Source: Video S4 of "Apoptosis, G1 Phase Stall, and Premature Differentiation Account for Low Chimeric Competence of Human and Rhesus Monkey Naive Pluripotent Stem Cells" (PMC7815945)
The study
The authors inject mouse, rhesus monkey or human pluripotent stem cells into rabbit or cynomolgus monkey embryos and compare how the donor cells behave in the host.

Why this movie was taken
It follows rhesus monkey embryonic stem cells (LyonES-tGFP-(S3) line) after reprogramming towards a naive state, most likely by the TL2i protocol (LIF, MEK and GSK3β inhibitors, and tamoxifen-activated STAT3). Ten cells were injected into a rabbit embryo at the morula stage (E2), which was then cultured in vitro. The donor cells carry a tauGFP transgene driven by the CAG promoter (green); the host embryo carries no GFP transgene, but rabbit embryos can be strongly autofluorescent. The grey channel is not described. Single panel, two-photon microscopy, follow-up for 48–72 h; frame interval and scale not given.

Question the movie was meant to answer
What happens over time to the injected green cells, in number, position and appearance, while the host embryo is in culture?

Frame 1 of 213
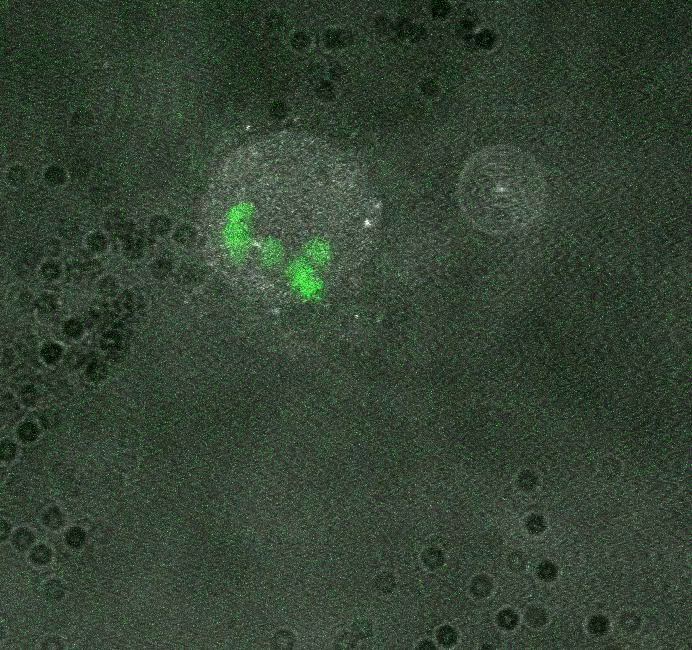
The host is a rabbit embryo at about the morula stage, a ball of cleaving blastomeres. As it develops, its outer cells normally polarise into trophectoderm and pump fluid to open a blastocoel, while the inner cells form the inner cell mass and then epiblast. Injected pluripotent cells can join that inner lineage only if they survive, adhere to the host cells and keep dividing at a pace compatible with the embryo. In other studies, primed primate stem cells placed in early embryos often stall or die, so the experiment asks whether naive-like reprogramming lets rhesus cells do better. TauGFP binds microtubules and so marks the donor cell bodies; because CAG is broadly active, loss of signal could mean death, but also transgene silencing or cells leaving the focal plane.

For now the donor cells are alive enough to hold bright tauGFP, and they lie within the embryo's outline in two small groups with a dimmer, rounded cell between them. Roughly five to seven seem to be present, but touching cells blur the count, and others of the ten may lie out of focus. They sit toward one side, probably where the pipette left them, so integration cannot yet be judged. The host shows no clear cavity, consistent with a morula.

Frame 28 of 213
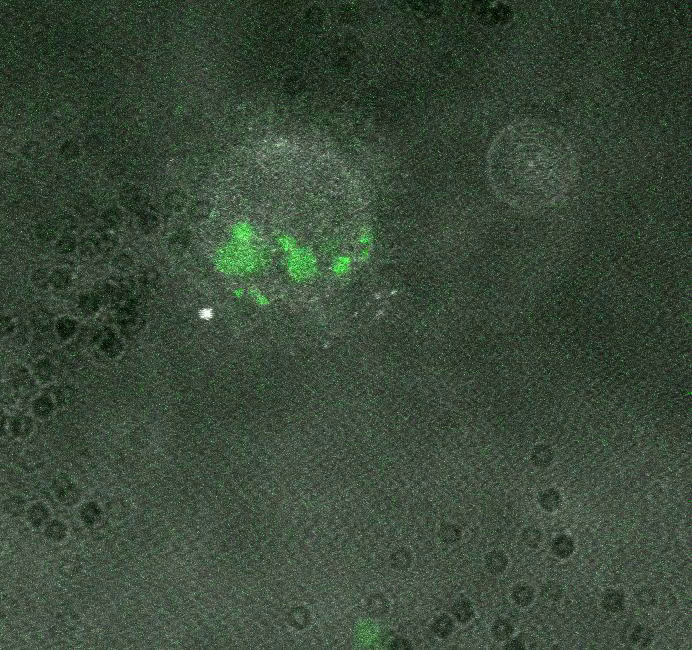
The donor cells first draw together and then spread apart, so they are mobile within the morula rather than fixed where the pipette left them. The two groups join early into a curved chain, then pack into one compact cluster, probably through cadherin adhesion between donor cells. From about frame 19 the cluster loosens. Two main clumps remain, and small tauGFP-positive pieces appear near the embryo's margin.

Host cleavage and compaction may be pushing donor cells apart, or they may be crawling between blastomeres. The small pieces look smaller than whole cell bodies, so they could be apoptotic fragments, but thin protrusions or cells only partly in focus would look the same. The larger clumps keep bright tauGFP, which argues against wholesale death or silencing so far. The broader patches could reflect division or flattening, but no division can be followed and the count stays unreliable. The host shows no clear cavity yet, so lineage position still cannot be judged.

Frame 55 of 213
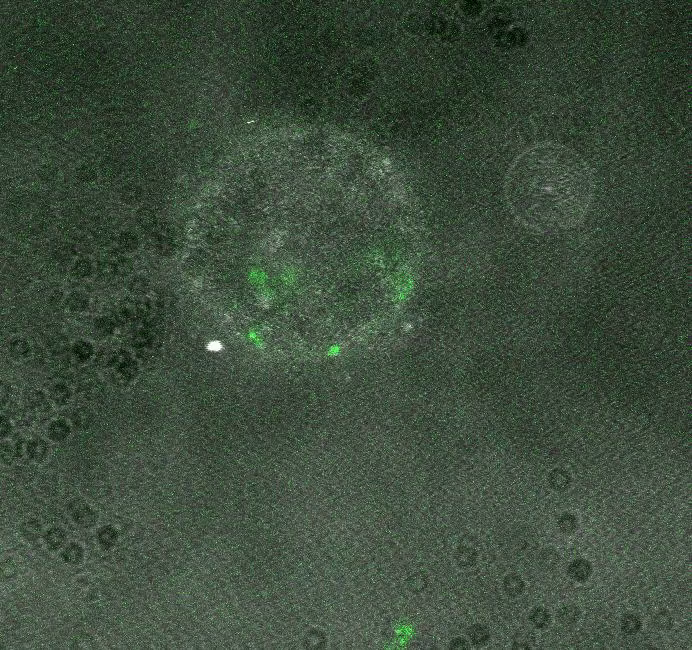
The host embryo now appears to be cavitating: its trophectoderm is probably pumping sodium inward so that water follows and swells a blastocoel behind tight junctions. The embryo holds its size until about frame 41, then widens by roughly 40% by frame 55, with a more distinct rim around a darker, mottled interior. That fits an early blastocyst, although no single clear cavity or inner cell mass can be outlined.

The donor cells keep bright tauGFP while they rearrange, then lose much of it from about frame 46, as the host expands. Their large clumps become dim patches, and small, compact bright pieces remain at the rim and inside. Swelling probably pulls the groups apart and carries some out of the focal plane. Death is also plausible, since the remnants look fragment-like; silencing alone would not explain the broken shapes. A tauGFP-positive object outside the embryo stays detectable, so a general loss of detection is unlikely. The visible donor mass has fallen, with no sign of proliferation.

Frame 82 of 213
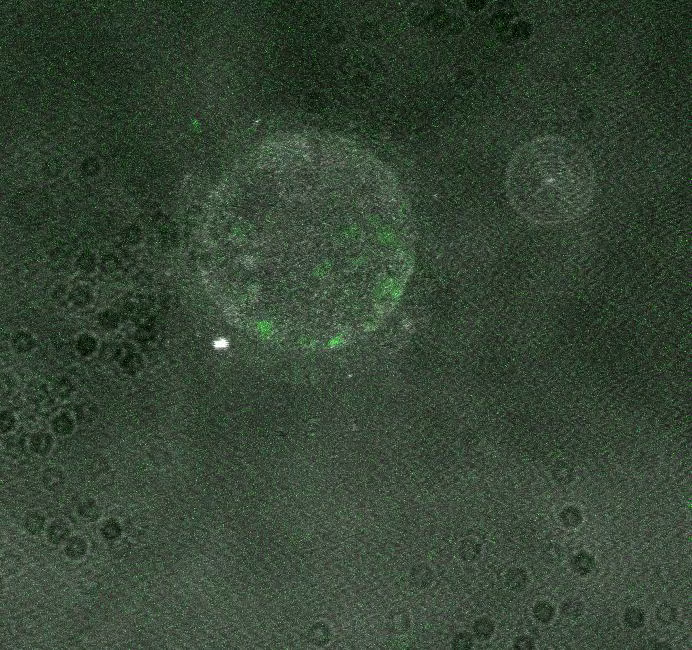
The host blastocyst stops expanding and draws in abruptly: its outline narrows by roughly 14% in the single interval after frame 56, then changes little through frame 82. A partial blastocoel collapse can be that fast, but a jump of the imaging plane could look the same.

Donor tauGFP returns after frame 55, and by frame 66 its bright area is again about what it was at the start, so the earlier fall was largely cells moving out of focus rather than death. Beside one wall the donor cells form a broad, diffuse patch that by frame 77 curves around a dark space, probably loosely joined or flattened cells around host cells or fluid. Opposite them, small bodies merge into one bright body, appear as two at frame 69, then one again, so a division cannot be claimed.

By frame 82 both groups have faded and the bright donor area is about a quarter of the starting value, while two compact marginal pieces persist. The tauGFP-positive object outside the embryo drops out at once between frames 76 and 77 as the whole field darkens, so the imaging plane probably shifted. Lysis of some cells is not excluded, but silencing of stable GFP within two hours is. The donor cells show no clear net growth.

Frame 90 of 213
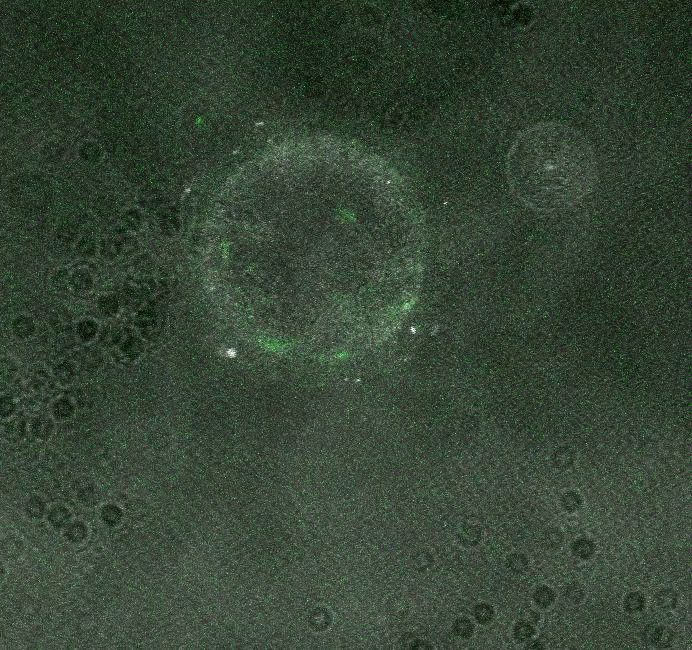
The host blastocyst is filling again: its outline widens by about 11% up to frame 88, then gives back more than half of that by frame 90. From about frame 86 a smooth, dark interior stands out inside a continuous paler rim, the clearest blastocoel so far. Renewed fluid pumping by the trophectoderm followed by a small leak would explain this, although shifts of plane around the embryo's equator could add to it. No inner cell mass can be outlined yet.

The remaining donor material lies mainly along the wall. The two compact marginal pieces flatten into thin streaks that follow its curve, probably stretched between the swelling cavity and the trophectoderm. Such reshaping favours soft cells over the compact apoptotic fragments suggested earlier, but dying cells can also be flattened. The patch on the neighbouring wall also becomes a streak, but it now shines as strongly in the undescribed second channel as in that of tauGFP, so host signal probably contributes there. One small body bright in tauGFP alone persists away from the wall, while a second fades by frame 89. The donor population is sparse and scattered, with no visible division, and wall contact alone does not show integration into a host lineage.

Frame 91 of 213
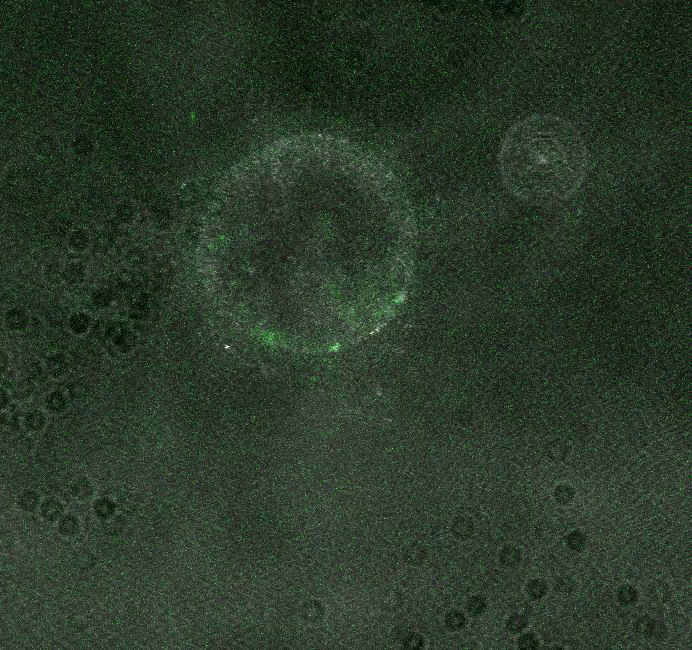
The host blastocyst and its donor cells show no clear biological change over this single interval, about 15–20 minutes if the follow-up lasts 48–72 h. The embryo and the objects around it shift together while details outside the embryo also change, so the focal plane has probably moved. The trophectoderm still encloses a darker interior, and its diameter is nearly unchanged, giving no sign of collapse.

The donor cells apparently lie at several depths. TauGFP persists in pieces along the same stretch of wall, and a diffuse patch becomes clearer just inside it, while the small body away from the wall almost disappears. A new plane explains this better than abrupt death, silencing or growth. Two wall pieces that looked like thin streaks now look more compact, so the earlier inference that the cavity was flattening soft cells is weaker than stated. Their viability and lineage position remain unresolved.

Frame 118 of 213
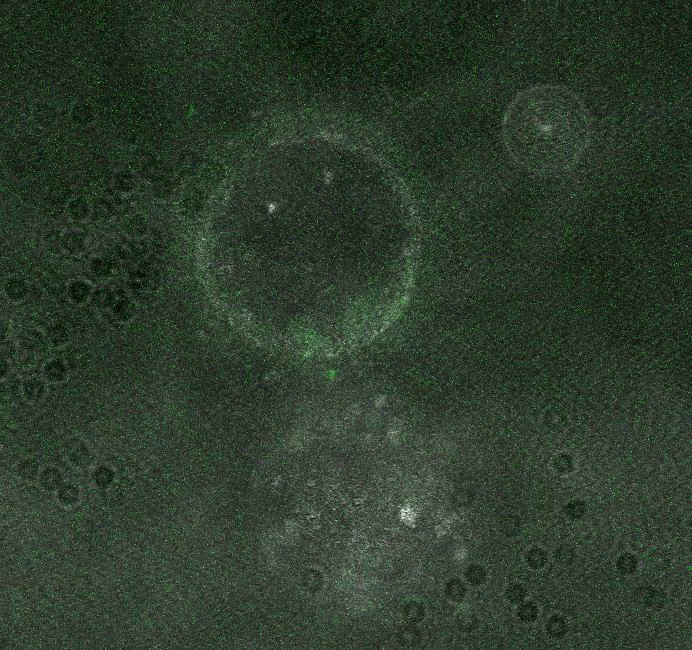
The host blastocyst now has one clear blastocoel, a dark cavity inside a continuous rim. Its diameter barely changes from frame 91, so the trophectoderm is apparently holding fluid behind sealed junctions rather than expanding further, although a more equatorial focal plane could also sharpen the cavity.

Little unmistakable donor material is left in view: the area of strong tauGFP falls to about a third of its frame 91 value. One donor patch on the wall bulges into the cavity around frames 105–109, dims by 113, and a patch lies nearby at 118. The broad patch on the neighbouring arc persists, but it shines about equally in the second channel, whereas the donor cells first shone almost only with tauGFP. Host autofluorescence therefore probably makes much of it. The wall looks thicker there, possibly inner cell mass, so donor integration at that site is a guess. A small piece just outside the rim is bright in tauGFP alone and could be an excluded donor cell or debris.

A granular, mostly tauGFP-negative mass gradually emerges beside the host. It could be host tissue already leaving the coat at another depth, or a neighbouring embryo. Companion recordings in this study show one embryo per field and a second body arising only by hatching, which favours the first, but no continuity with the wall is clear yet.

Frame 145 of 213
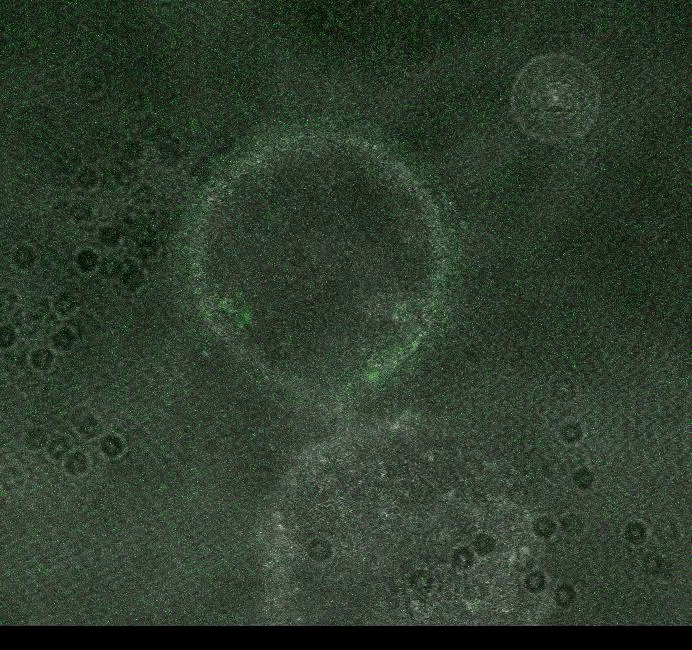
The host blastocyst is hatching: blastocoel pressure seems to be pushing part of it out through a gap in its coat, perhaps the hole left by injection. From about frame 131 its wall tapers toward the granular mass, and by frame 145 the two meet at a narrow neck, while the mass has gained a rounded edge of its own and is about as wide as the enclosed part. A pressed-up neighbour is not fully excluded. The enclosed part widens near frame 127, narrows by 136, then ends roughly 15% wider than at 118, consistent with partial collapse and refilling, or focus shifts.

The clearest donor material is a compact body inside the wall on one side of the neck. It is visible from about frame 128, stands out in tauGFP alone by 140 and is dimmer by 145. It may be the earlier wall patch carried along by the swelling cavity, but the path between is not resolved. On the other side of the neck the wall thins into a band that is bright in both channels, with only a small spot of purer tauGFP at frame 140, so most of that band may be host signal. The emerging mass carries almost no tauGFP. Donor material shows no growth or division, and wall contact still does not prove integration.

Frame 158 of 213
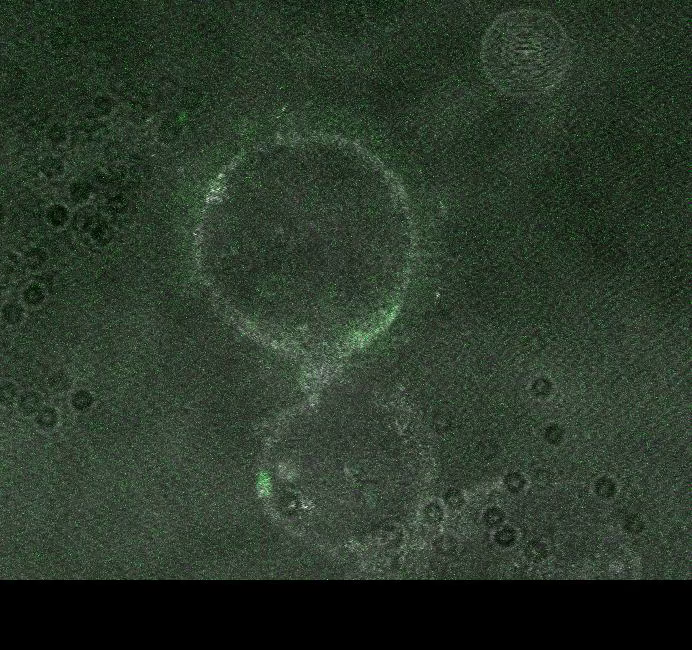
The blastocyst now looks like a figure of eight, strengthening the hatching reading: the enclosed part narrows by roughly an eighth, a thick column of pale tissue fills the neck around frames 153–156, and by 158 the walls of the enclosed part and of a rounded outer lobe run into each other at a tight neck. The trophectoderm is probably squeezing out through a small gap in the coat, with cells and fluid shifting outward. The outer tissue loses its outline around frames 154–156 and reappears as a smaller lobe at 158 beside a second mass, so partial collapse, or a change of focal plane, is possible.

The compact donor body slides along the wall toward the neck through frame 156, probably carried with the host tissue, and is no longer distinct at 158. A bright body then lies on the outer lobe's wall. It could be the same cells carried out with the hatching tissue, but no transit is seen, it also shines in the second channel, and a body entering focus is equally plausible. The band on the other side of the neck brightens in both channels together, so this is not evidence of more tauGFP. No division or growth is visible.

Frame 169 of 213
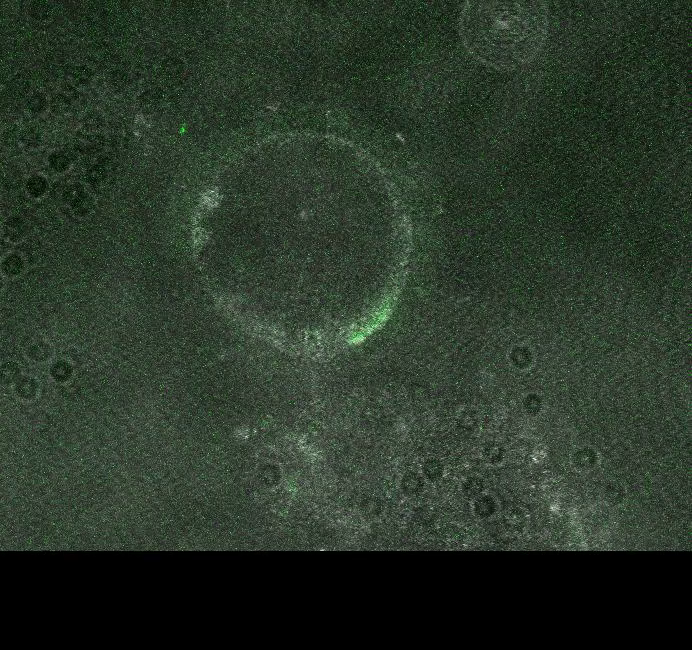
The enclosed sphere keeps its diameter while the tissue outside the neck reorganises, and its rim becomes thinner and sharper. It may be a part of the blastocyst still holding fluid, or by now mostly the coat, with residual cells stuck to its inside; in companion recordings, emptied coats look just like this, round, dark inside, with bright patches on the rim. The outer lobe keeps a partial rim until about frame 164, then blurs into a granular mass, through partial collapse or by leaving focus. Beside it a second rounded body rises with its own rim, becoming about as wide as the enclosed sphere by frame 163, probably more of the hatching blastocyst. The neck fades too, so continued extrusion cannot be followed.

The band beside the neck becomes brighter and sharper from frame 160, but in both channels at once. The early donor groups shone almost only with tauGFP, while in a companion movie a patch bright in both channels sits on an emptied coat away from the tauGFP-only donor cells. The band is therefore probably coat or host signal, perhaps with some donor material, and cannot be read as donor persistence or growth. The body on the outer lobe breaks into faint patches, through tissue movement, defocus or death. A tauGFP-positive speck outside the embryo stays visible, so detection itself has not failed.

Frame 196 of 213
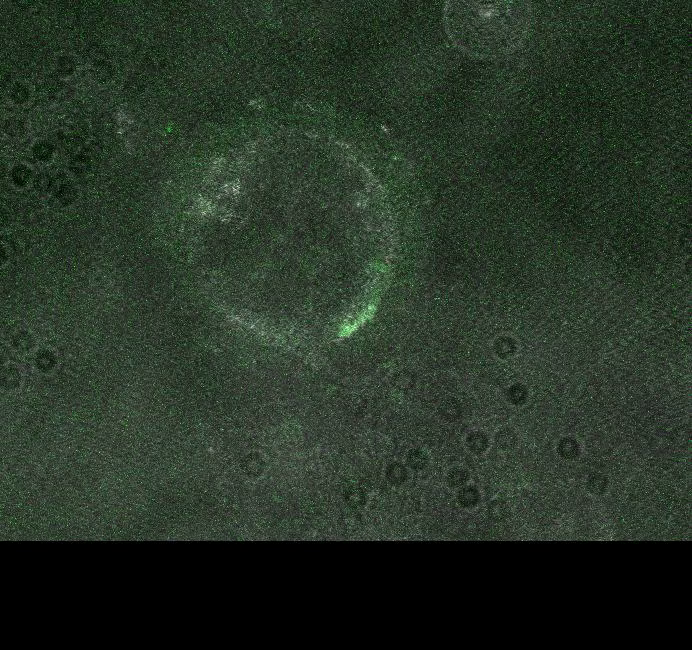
The enclosed sphere keeps its size within about 5%, with a blurrier wall by frame 196. Either a sealed epithelium still holds fluid inside, or an emptied coat simply keeps its own shape; the steadiness beside such changeable outer tissue favours the coat, but that is a guess.

The band stays on the same arc of the rim, bright in both channels in nearly constant proportion. From about frame 191 it reaches farther along the rim, longer rather than bulkier. Its share of the tauGFP channel is higher than in other host structures of the same frames, so donor material within it is not excluded, but it lacks the nearly pure tauGFP signal of the early donor cells. No division is visible.

Across the cavity, a granular, mostly tauGFP-negative cluster fades around frame 178, then returns and projects inward by 187–196. It could be inner cell mass left behind, or loose or dying host cells on the inside of the coat.

The outside tissue largely fades, a large rimmed body reappears around 190–194, and it is gone by 196. Refilling that fast is unlikely, so the hatching part is probably moving in and out of the focal plane.

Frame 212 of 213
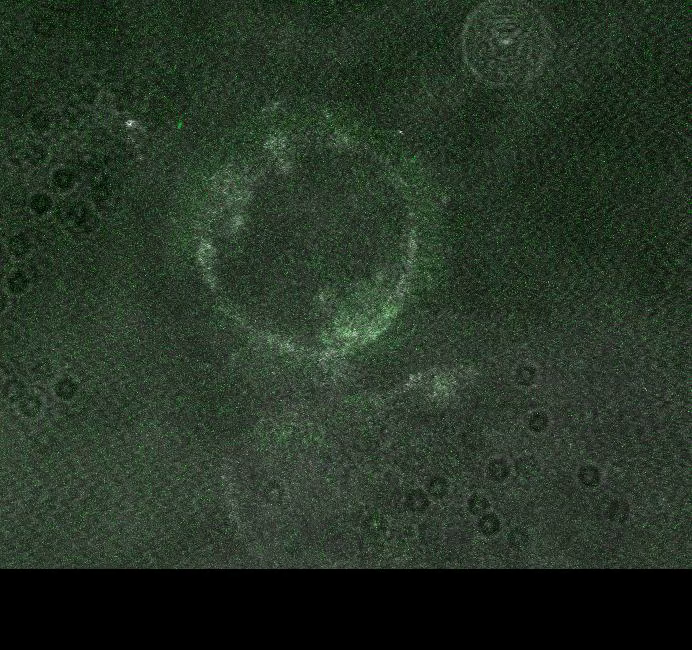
The enclosed sphere changes little in size, widening by about 5% at most and staying within the range it has kept since frame 157, so there is no sure sign of refilling.

The band becomes a mound: it thickens inward from about frame 201, bulges into the cavity by 204, then broadens and dims by 212. Rounding up or detaching cells could produce this, but deeper material entering focus would too, since the opposite side of the rim thickens over the same frames. The mound still shines in both channels, and a faint haze in the tauGFP channel also grows all around the outside of the rim, where no donor cells lie, so host or coat autofluorescence must contribute to the late signal. Neither growth nor silencing of donor cells can be claimed, and no division is visible.

The granular cluster opposite flattens into several clumps along the wall, which weakens my inner cell mass reading and would fit residual host cells. Outside, a pale patch appears by frame 207, but it is no brighter in the tauGFP channel than other host tissue, so it is probably part of the hatching blastocyst.

No object with the nearly pure tauGFP signal of the early donor cells stands out in the sphere at this point, so donor survival to here is uncertain.

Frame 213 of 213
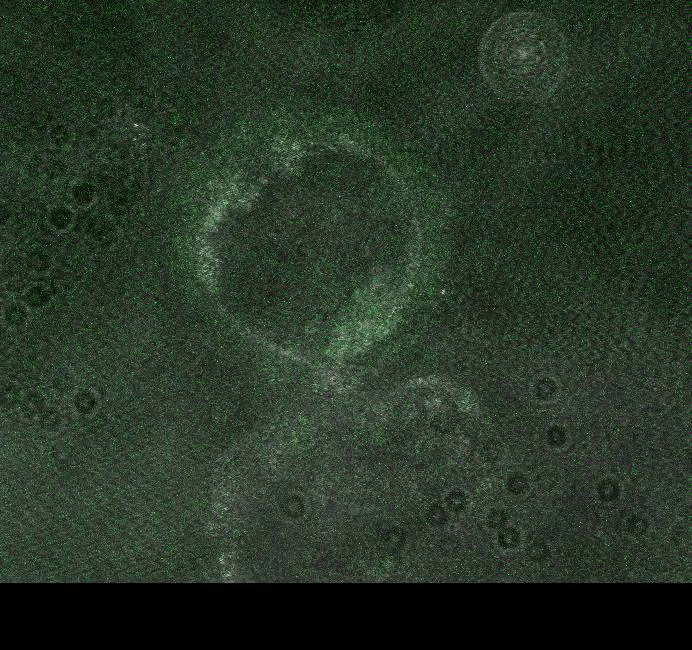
The enclosed sphere keeps its size over this last interval. The mound on its wall now looks like an even, dimmer band with a straighter inner edge, still bright in both channels, more likely a different optical slice through one mass than growth, death or silencing within a single interval.

Outside, a large, faint rimmed body comes back at once, far too fast for inflation, so a depth change probably reveals it. The sphere's wall tapers toward it, with pale material between them, as at the neck seen earlier. This fits a blastocyst that has largely hatched and still touches its coat, although no continuous passage is resolved here. The body carries no tauGFP above the host level in this plane.

The movie ends with a signal at one site that cannot be assigned to donor cells with confidence, and without visible division or integration.

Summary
A rabbit morula hosts rhesus donor cells while its outer cells become trophectoderm, which seals, pumps fluid and opens a blastocoel. If the 213 frames span 48–72 h, one frame is about 14–20 minutes. Donor cells begin as bright tauGFP groups (frame 1), gather into a cluster, then loosen from about frame 19 (4–6 h). The host widens by roughly 40% between frames 41 and 55 (9–19 h), probably starting cavitation, while donor cells scatter; it then draws in abruptly. Their signal fades and returns, so focus explains part of the loss, but by frame 82 it is about a quarter of the start, and by 118 (27–40 h), when a clear cavity stands, a few percent. From about frame 131 (30–44 h) the wall tapers and host tissue leaves through a narrow neck, so the blastocyst hatches; a neighbouring embryo is unlikely. What stays behind is probably largely the coat with residual cells. The late band on its rim (frames 158–213) shines in both channels, unlike the early donor cells, so it is probably mostly host or coat autofluorescence.

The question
The movie answers this partly. In number, roughly five to seven donor cells are visible at frame 1; their bright area grows by at most about a third up to frame 44, with no division that can be followed, then dwindles in the imaged plane. Mouse cells in the companion movie instead build a large, expanding mass inside the rabbit embryo. In position, the donor cells go from two groups to scattered pieces (frame 82), then to small bodies at the wall; the last clear one is carried to the hatching neck (frames 128–156). In appearance, bright rounded clumps become small pieces and faint patches. The late band cannot be counted as surviving donor cells. One focal plane and a hatching host that leaves it prevent separating death from cells carried away, and nothing shows epiblast integration.

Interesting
1. The donor cells cluster before cavitation, then disperse. They may adhere to one another better than to host cells, so that host compaction and swelling separate them. The rearrangement is fairly certain, its cause is not. Test: complete z-stacks with tracked nuclei, and E-cadherin staining or blocking.

2. The late band could be mistaken for donor cells. A companion movie shows a patch bright in both channels on an emptied coat, away from the tauGFP-only donor cells, so the coat or cells stuck to it probably autofluoresce. The mixed signal is fairly certain; that no donor material lies in the band is not. Test: spectral unmixing, uninjected hatching embryos, and anti-GFP staining of coats and hatched blastocysts.

3. Hatching may carry donor cells out of view. The last compact donor body reaches the neck at frame 156, and a bright body lies on the outer lobe at 158. Passage is a guess, since none was seen. Test: a larger field and depth range, then staining of hatched blastocysts for SOX2, CDX2, GATA6 and GFP.

